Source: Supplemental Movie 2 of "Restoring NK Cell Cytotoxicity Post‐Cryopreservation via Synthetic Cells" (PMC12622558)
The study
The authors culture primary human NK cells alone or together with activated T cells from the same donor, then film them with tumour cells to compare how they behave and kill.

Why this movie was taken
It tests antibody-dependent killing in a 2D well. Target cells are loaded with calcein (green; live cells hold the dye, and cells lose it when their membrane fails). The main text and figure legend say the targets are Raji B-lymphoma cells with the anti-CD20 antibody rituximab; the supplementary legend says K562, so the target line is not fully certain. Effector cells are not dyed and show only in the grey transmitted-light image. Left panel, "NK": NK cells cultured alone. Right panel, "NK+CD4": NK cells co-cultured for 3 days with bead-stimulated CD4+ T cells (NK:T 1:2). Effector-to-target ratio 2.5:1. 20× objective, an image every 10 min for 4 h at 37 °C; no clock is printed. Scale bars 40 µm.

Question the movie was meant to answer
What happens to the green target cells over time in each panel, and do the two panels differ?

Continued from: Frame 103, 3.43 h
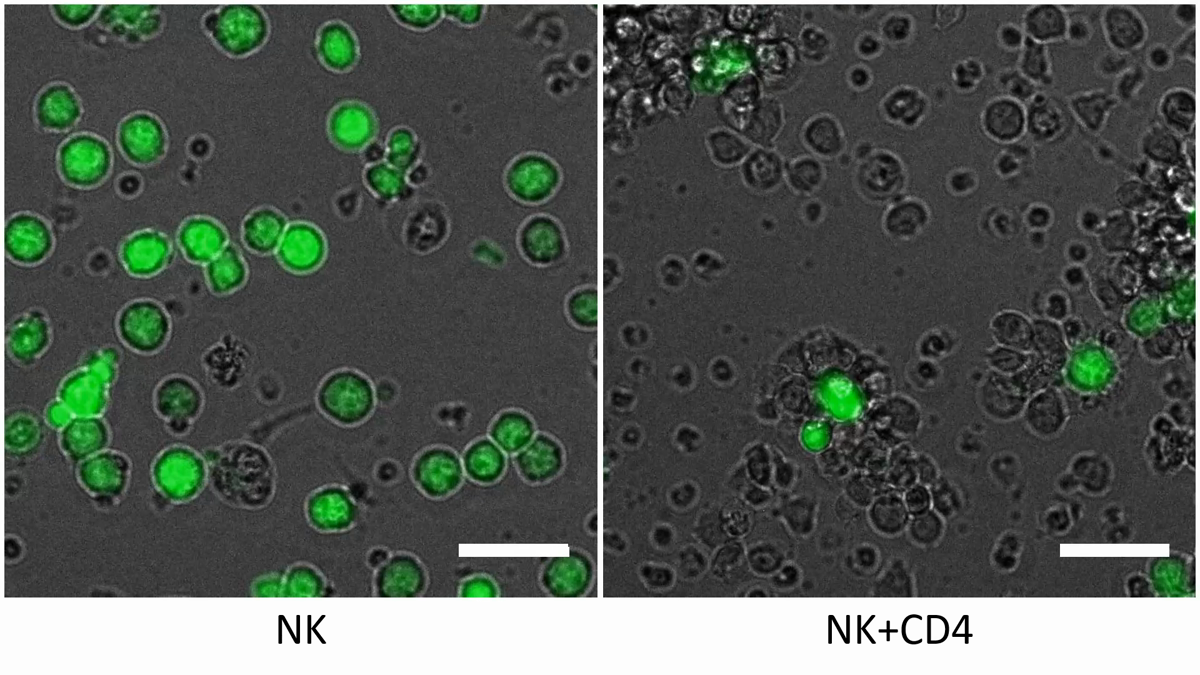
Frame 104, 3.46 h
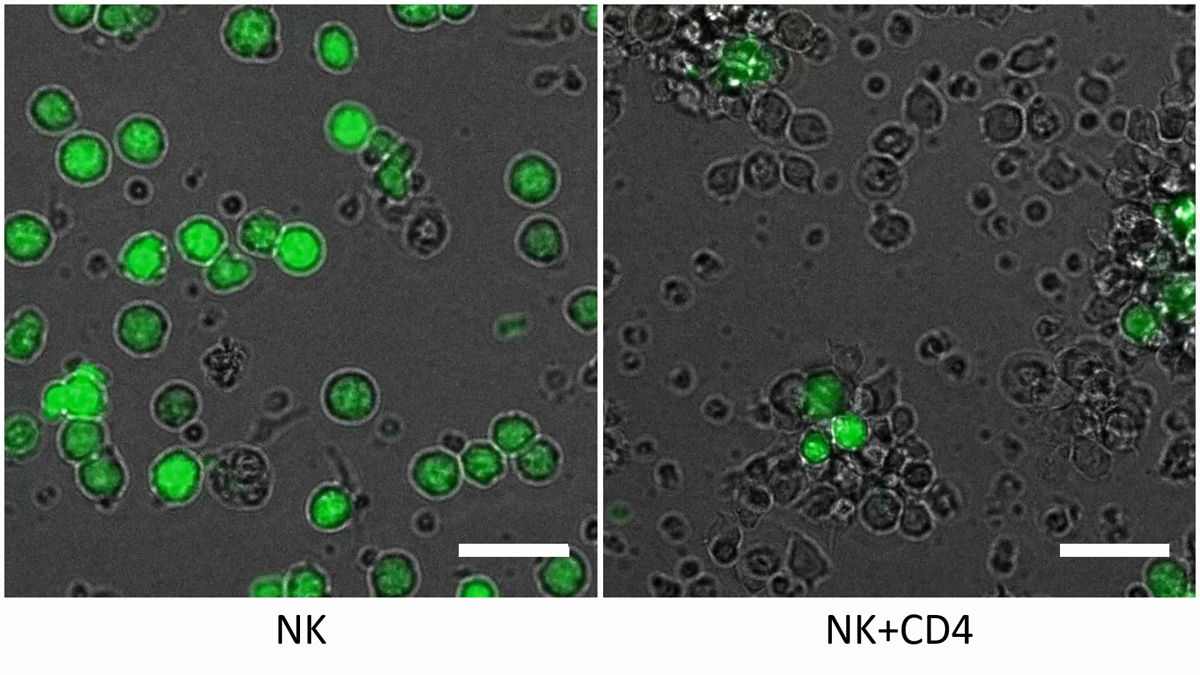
The NK+CD4 effectors have probably killed the second long-held target. In one imaging step it goes from brightly filled to no visible calcein, leaving large, pale, granular bodies among flattened effectors where it was held. The dyed targets at the nearby aggregate's edge are accounted for, so lysis fits better than transfer or burial. It had shown a fuzzy, budding rim for about 80 minutes (eight imaging steps). Its partner leaked in stages, but this membrane failed abruptly, perhaps as apoptosis ended in secondary necrosis or after a late perforin hit.

In the rosette, the bright oval separates again into a larger, dimmer body and a small bright one, so the two had overlapped. The larger one is nearly 40% dimmer than when it joined the rosette, more than the general fading of intact targets over the same time, so partial leakage is likely, though focus could contribute.

In the NK panel, the lower-left target draws its chain of lobes back into a compact, bright mass, so its cortex still contracts around a sealed membrane. The collapsed upper target spreads into lobes with only about a tenth less dye, so no new lysis is clear.

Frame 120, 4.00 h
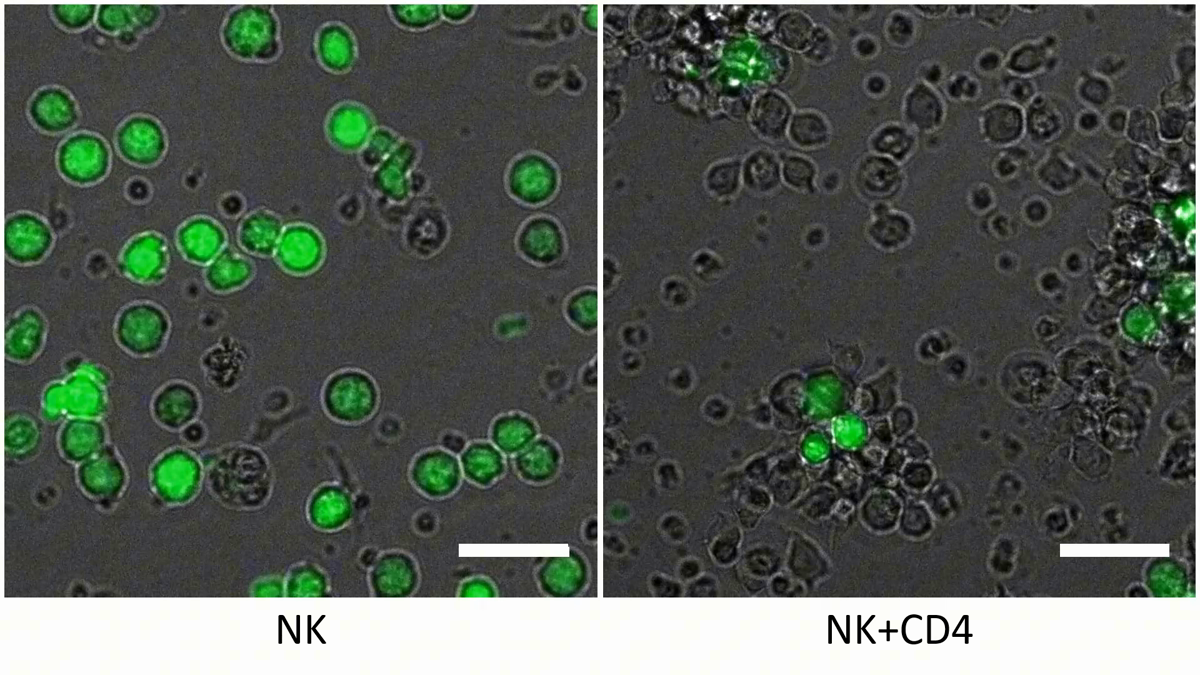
Neither population visibly changed: from 3.46 h onward even the motile effectors and the blebbing targets keep identical outlines. The movie is holding its last exposure, so this is an endpoint rather than a half-hour pause in killing. The movie contains 25 distinct exposures, which at 10 minutes apart span exactly 4 h; the last was therefore probably taken near 4 h, and label times run early by up to about half an hour.

In this end state, most targets with NK cells cultured alone still hold calcein, including blebbed and lobed ones, beside a few undyed ghosts; injury is more common than membrane failure. Even intact targets there have faded by roughly 40% since the start, through bleaching or slow dye leak, so mild dimming is not killing. In the NK+CD4 field only about eight dyed targets or clusters of targets remain, nearly all in or beside effector clusters, and pale granular bodies lie where the bridged pair was held. This supports faster, contact-dependent lysis after co-culture. The movie cannot tell whether each NK cell kills better, because visible effectors are far denser there, T cells may contribute, and burial or drift removes some targets from the count.

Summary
NK cells bind antibody-coated targets, probably through CD16. From other work, they then deliver perforin and granzymes or engage death receptors. Calcein reports only the last step, membrane failure.

The NK+CD4 effectors began within 0.17 h: targets touching them dimmed, and several lost their dye by 0.44–0.77 h. They gathered targets into clusters that packed, split and re-formed, hiding some targets. By about 2.4 h, two targets held for some two hours blebbed while still sealed; one leaked in stages (3.06–3.33 h) and its partner lost its dye abruptly by 3.46 h.

With NK cells cultured alone, most targets stayed filled. One became a ghost by 0.61 h beside small undyed cells; another blebbed from about 0.87 h and ruptured by 1.75 h. A third, touched by small undyed bodies from 0.44 h, broke into dyed lobes only at 3.06 h. More targets blebbed or became lobed from 1.6 h on without clear lysis, and some rounded up again. Nothing changed after 3.46 h, a held last exposure; 25 exposures 10 minutes apart fill the 4 h, so label times run up to half an hour early, and durations below count exposures.

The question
Targets in the NK panel mostly keep their calcein: about 35 dyed objects are in view throughout, many ragged or lobed by the end and about 40% dimmer overall, beside a few ghosts. In the NK+CD4 panel, 31 dyed objects at 0.00 h fall to 17 by 1.04 h, 11 by 1.92 h and 8 at the end, nearly all in or beside effector clusters. The panels therefore differ, with loss earlier and greater after co-culture; the 0.00, 0.77, 1.92 and 4.00 h frames show this best.

The movie answers clearly that the fields differ, but only partly why. Visible undyed bodies are more than ten times as numerous in NK+CD4 at the start and still over four times at the end, T cells may contribute, and burial or drift exaggerates loss. Calcein can also stay in apoptotic bodies (PMC4619620), so NK-panel killing may be undercounted. The companion natural-cytotoxicity movie (Movie 1, K562) shows the same sparse and crowded fields and the same contrast in target loss, so this movie does not isolate the antibody's contribution. One field per condition, without no-effector or no-antibody controls, cannot show better killing per NK cell.

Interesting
1. Three targets blebbed for about 60–80 minutes before rupture or near-complete dye loss, while others recovered their shape. This could mean slow apoptosis, granzyme-induced necroptosis, described for epithelial targets (PMC8323222), or repairable sublytic perforin hits (fairly sure of the delay, unsure of the mechanism). Test with a caspase-3 reporter, annexin V and propidium iodide, plus perforin, caspase or RIPK inhibition.

2. Touching or co-held targets had different fates: one neighbour of a ghost stayed filled to the end, and the bridged pair failed separately. Death is probably delivered cell by cell, or targets differ in resistance (fairly sure of the observation). Track lytic granules, and measure CD20 and rituximab on each target.

3. Co-cultured effectors formed large, remodelling aggregates that captured targets. Activation-driven adhesion, perhaps through LFA-1/ICAM-1, could concentrate killing or shield buried targets; carried-over beads could also contribute to the refractile core (a guess). Label NK and T cells separately, remove beads, block LFA-1, image in 3D and match effector density.

